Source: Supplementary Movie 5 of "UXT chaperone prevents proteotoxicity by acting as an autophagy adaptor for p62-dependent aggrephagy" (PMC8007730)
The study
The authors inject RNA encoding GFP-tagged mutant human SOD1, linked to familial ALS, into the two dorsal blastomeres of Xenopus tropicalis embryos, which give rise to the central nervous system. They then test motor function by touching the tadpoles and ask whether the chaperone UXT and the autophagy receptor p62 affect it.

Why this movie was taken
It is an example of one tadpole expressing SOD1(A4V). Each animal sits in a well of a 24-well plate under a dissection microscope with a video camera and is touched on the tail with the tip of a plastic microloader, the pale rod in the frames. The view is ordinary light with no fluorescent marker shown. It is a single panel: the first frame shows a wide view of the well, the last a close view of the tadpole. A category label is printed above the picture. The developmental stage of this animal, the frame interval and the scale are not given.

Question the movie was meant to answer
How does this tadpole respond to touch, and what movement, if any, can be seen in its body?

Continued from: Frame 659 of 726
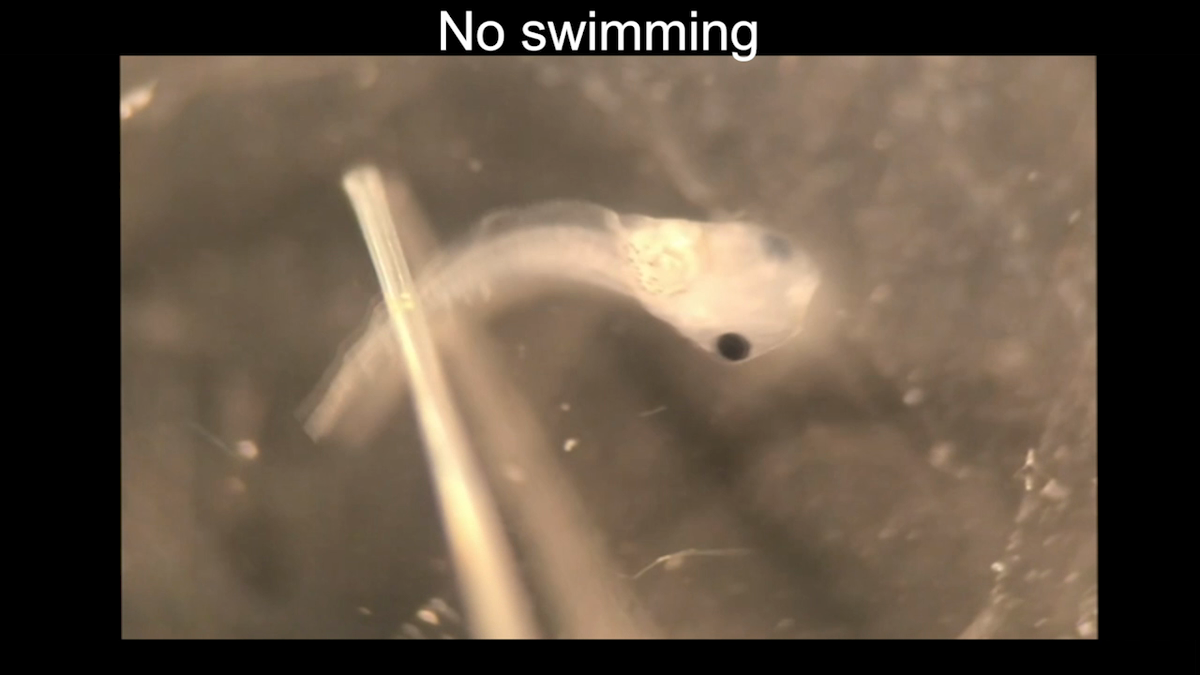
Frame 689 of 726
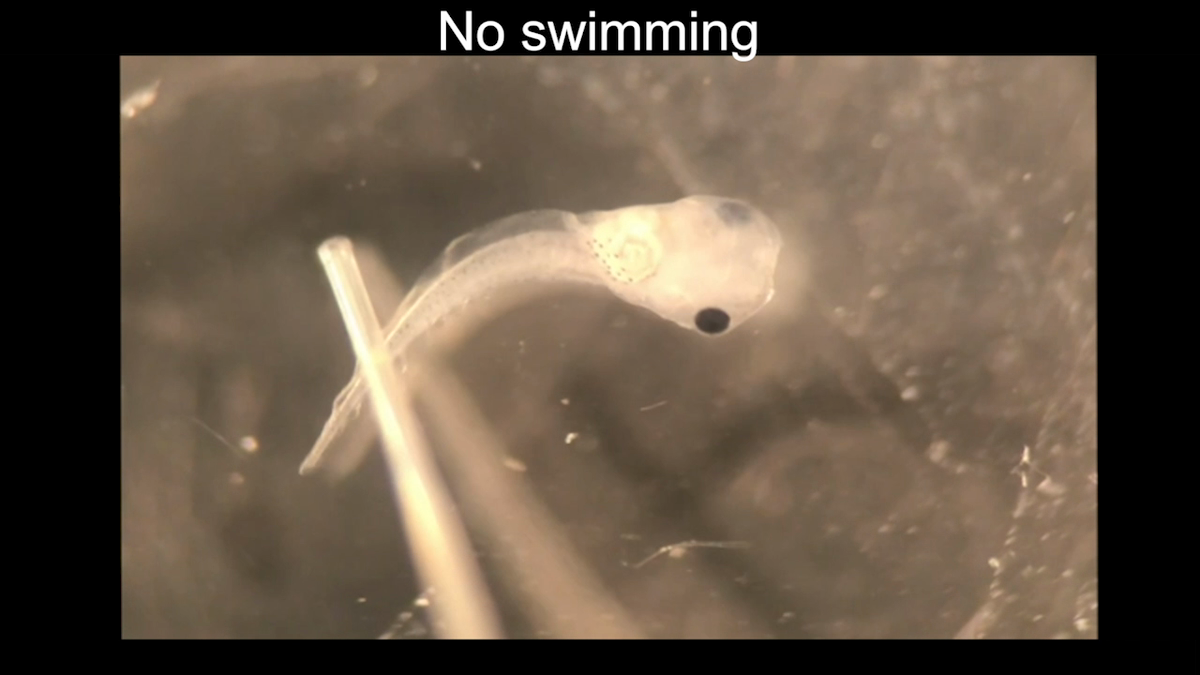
The tadpole's heart is beating, even though its body only follows the rod. On the belly-side midline, between the gut and the eyes, two neighbouring patches brighten and dim in opposite phase through about three regular cycles, while the nearby gut and head show no such rhythm. That fits blood or heart wall moving with each beat. The animal is therefore alive, which removes death as the reason for its stillness. Heart muscle makes its own rhythm, so this does not test spinal motor output.

The trunk and tail give no contraction that I can identify. As the rod shifts slightly toward the convex side, the tail tip swings out with it. When the rod moves back further, the tail swings toward the concave side and the head yaws the opposite way, so the whole body pivots by roughly 15 degrees. Its curve hardly changes, whereas a coil or swimming stroke would change it. The head yaw I noted last time also reverses, which weakens the idea that one-sided contraction caused it.

A curled outline in the belly supports early gut folding. Repeated probable skin contact still evokes no effective motor rhythm in a living animal, consistent with SOD1(A4V) impairing motor output, though sensory failure or weak skeletal muscle remain possible.

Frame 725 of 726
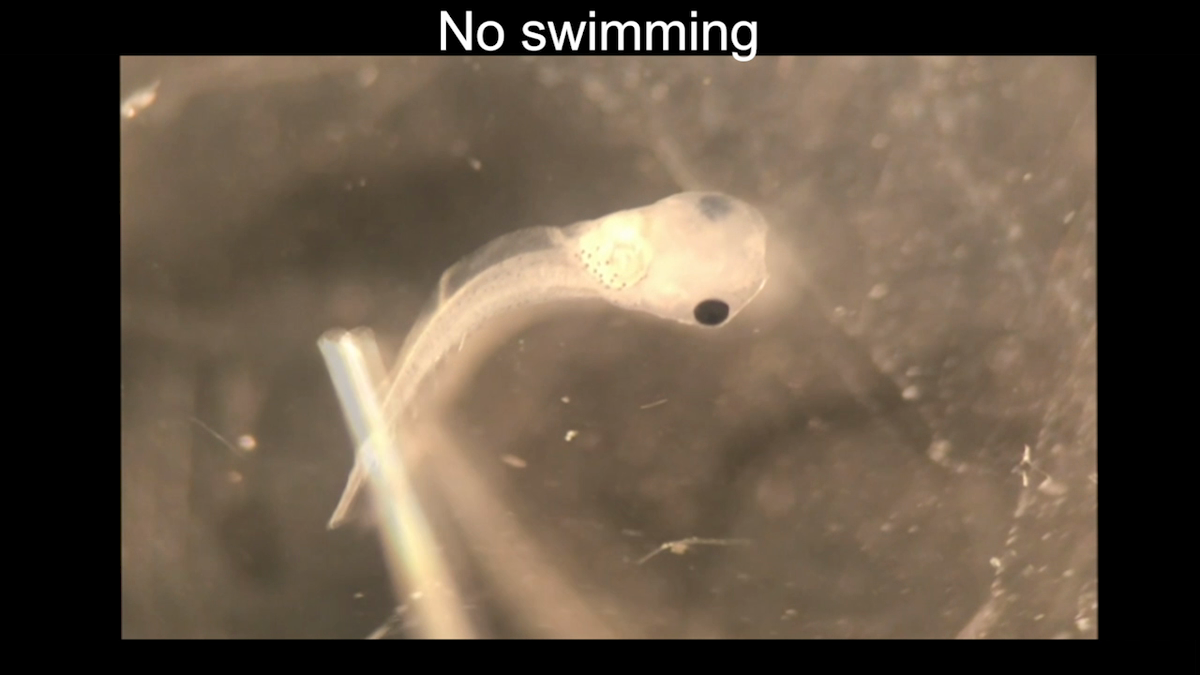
The tadpole ends the movie with a steadily beating heart and a body that moves only with the rod. The two patches between gut and eyes keep alternating through about three more cycles, one roughly every 10 frames, at the same pace as before. The regular rhythm shows working heart muscle and a living animal; the unstated frame interval prevents giving a rate in beats per minute.

I can identify no coil or swimming beat. As the rod draws back, the tail tip follows it toward the concave side and the head yaws about 10 degrees the opposite way, leaving the body's curve almost unchanged. Most of this happens early. When the rod is nearly still, the head and trunk stop too, and the tail tip drifts again as the rod slides away.

The tail tip does travel a little further just after the rod pauses, and its face broadens and narrows. A weak twitch is possible, but recoil and twisting of a flexible tail explain this without muscle activity.

A living tadpole therefore gives no effective left-right drive despite repeated probable tail contact. That fits impaired motor output in an SOD1(A4V)-expressing nervous system, but one animal cannot separate it from failed sensation or weak skeletal muscle. Neither aggregates nor neurons are visible here.

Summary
A touch-evoked escape needs skin mechanosensory neurons, hindbrain and spinal circuits, motor neurons and trunk and tail muscle, ending in alternating left-right bends that drive the tadpole head-first. In this SOD1(A4V) animal, I never saw that output, yet its heart beats. In frames 93-323 it moved with the rod or with stirred water, including a tail-leading half-turn around frames 217-231. After the rod left, it kept turning in one sense, at about 2 degrees per frame near frame 325, 0.6 near 430 and 0.3 or less by 551, as fading swirl would do. The recording is cut at frame 553. In the close view that follows, the tadpole rolled from its side to what is probably belly-up (by frame 627) without righting itself, its tail partly unbent (629-635), and its body was pushed forward (639), dragged backward (659) and pivoted (689-725) as the rod moved against the tail. It showed no coil or alternating beat. A regular heartbeat is seen in frames 661-725. The dark paired eyes make simple immaturity an unlikely cause, but the failing link stays unknown.

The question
The tadpole does not swim when touched. The one movement clearly its own is its heartbeat: between the gut and the eyes, two neighbouring patches brighten and dim in opposite phase about every 10 frames, which the surrounding head and gut do not. The animal is alive, so death does not explain the failed escape. Nearly all its other movement is passive, best seen in frames 639-725, where the rod moves the tail and the body follows with its curve nearly unchanged. Whether any skeletal muscle contracts is unresolved. The tail's unbending in frames 629-635 and a small tip movement after a rod pause near the end could each include a weak twitch, but the rod was never fully still. In the same study's scoring movie, the animal labelled normal leaves the spot within a few frames of the rod reaching its tail. One animal still cannot establish that SOD1(A4V) caused the failure.

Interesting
1. The heart beats while trunk and tail muscle give no effective output. The heart generates its own rhythm, whereas swimming muscle waits for motor neurons, so a selective neural or neuromuscular failure fits; heart precursors may also have received less mutant RNA. In other work, *X. tropicalis* mutants without a heartbeat still swim normally (PMC2786259), so poor circulation alone would be an unlikely cause. I am confident in the heartbeat, less in its meaning. GFP mapping and direct stimulation of the tail muscle would test it.

2. Paired pigmented eyes, belly pigment cells and a curled gut outline formed despite absent swimming. This could mean selective motor vulnerability, but dorsal blastomeres also contribute to axial muscle and notochord, so muscle may carry the mutant protein. I am confident about the eyes, much less about the cause. Ventral-root recording during skin touch would separate failed sensation or central drive from failure beyond the motor nerve.

3. The tail stays curved and its thin fin looks ruffled, perhaps frayed. Abnormal axial growth, unequal muscle tone, tissue damage or rod support are possible. Confidence is moderate for the posture, low for its cause. Imaging freely floating tadpoles before and after anaesthesia, then staining muscle and notochord, would distinguish these.

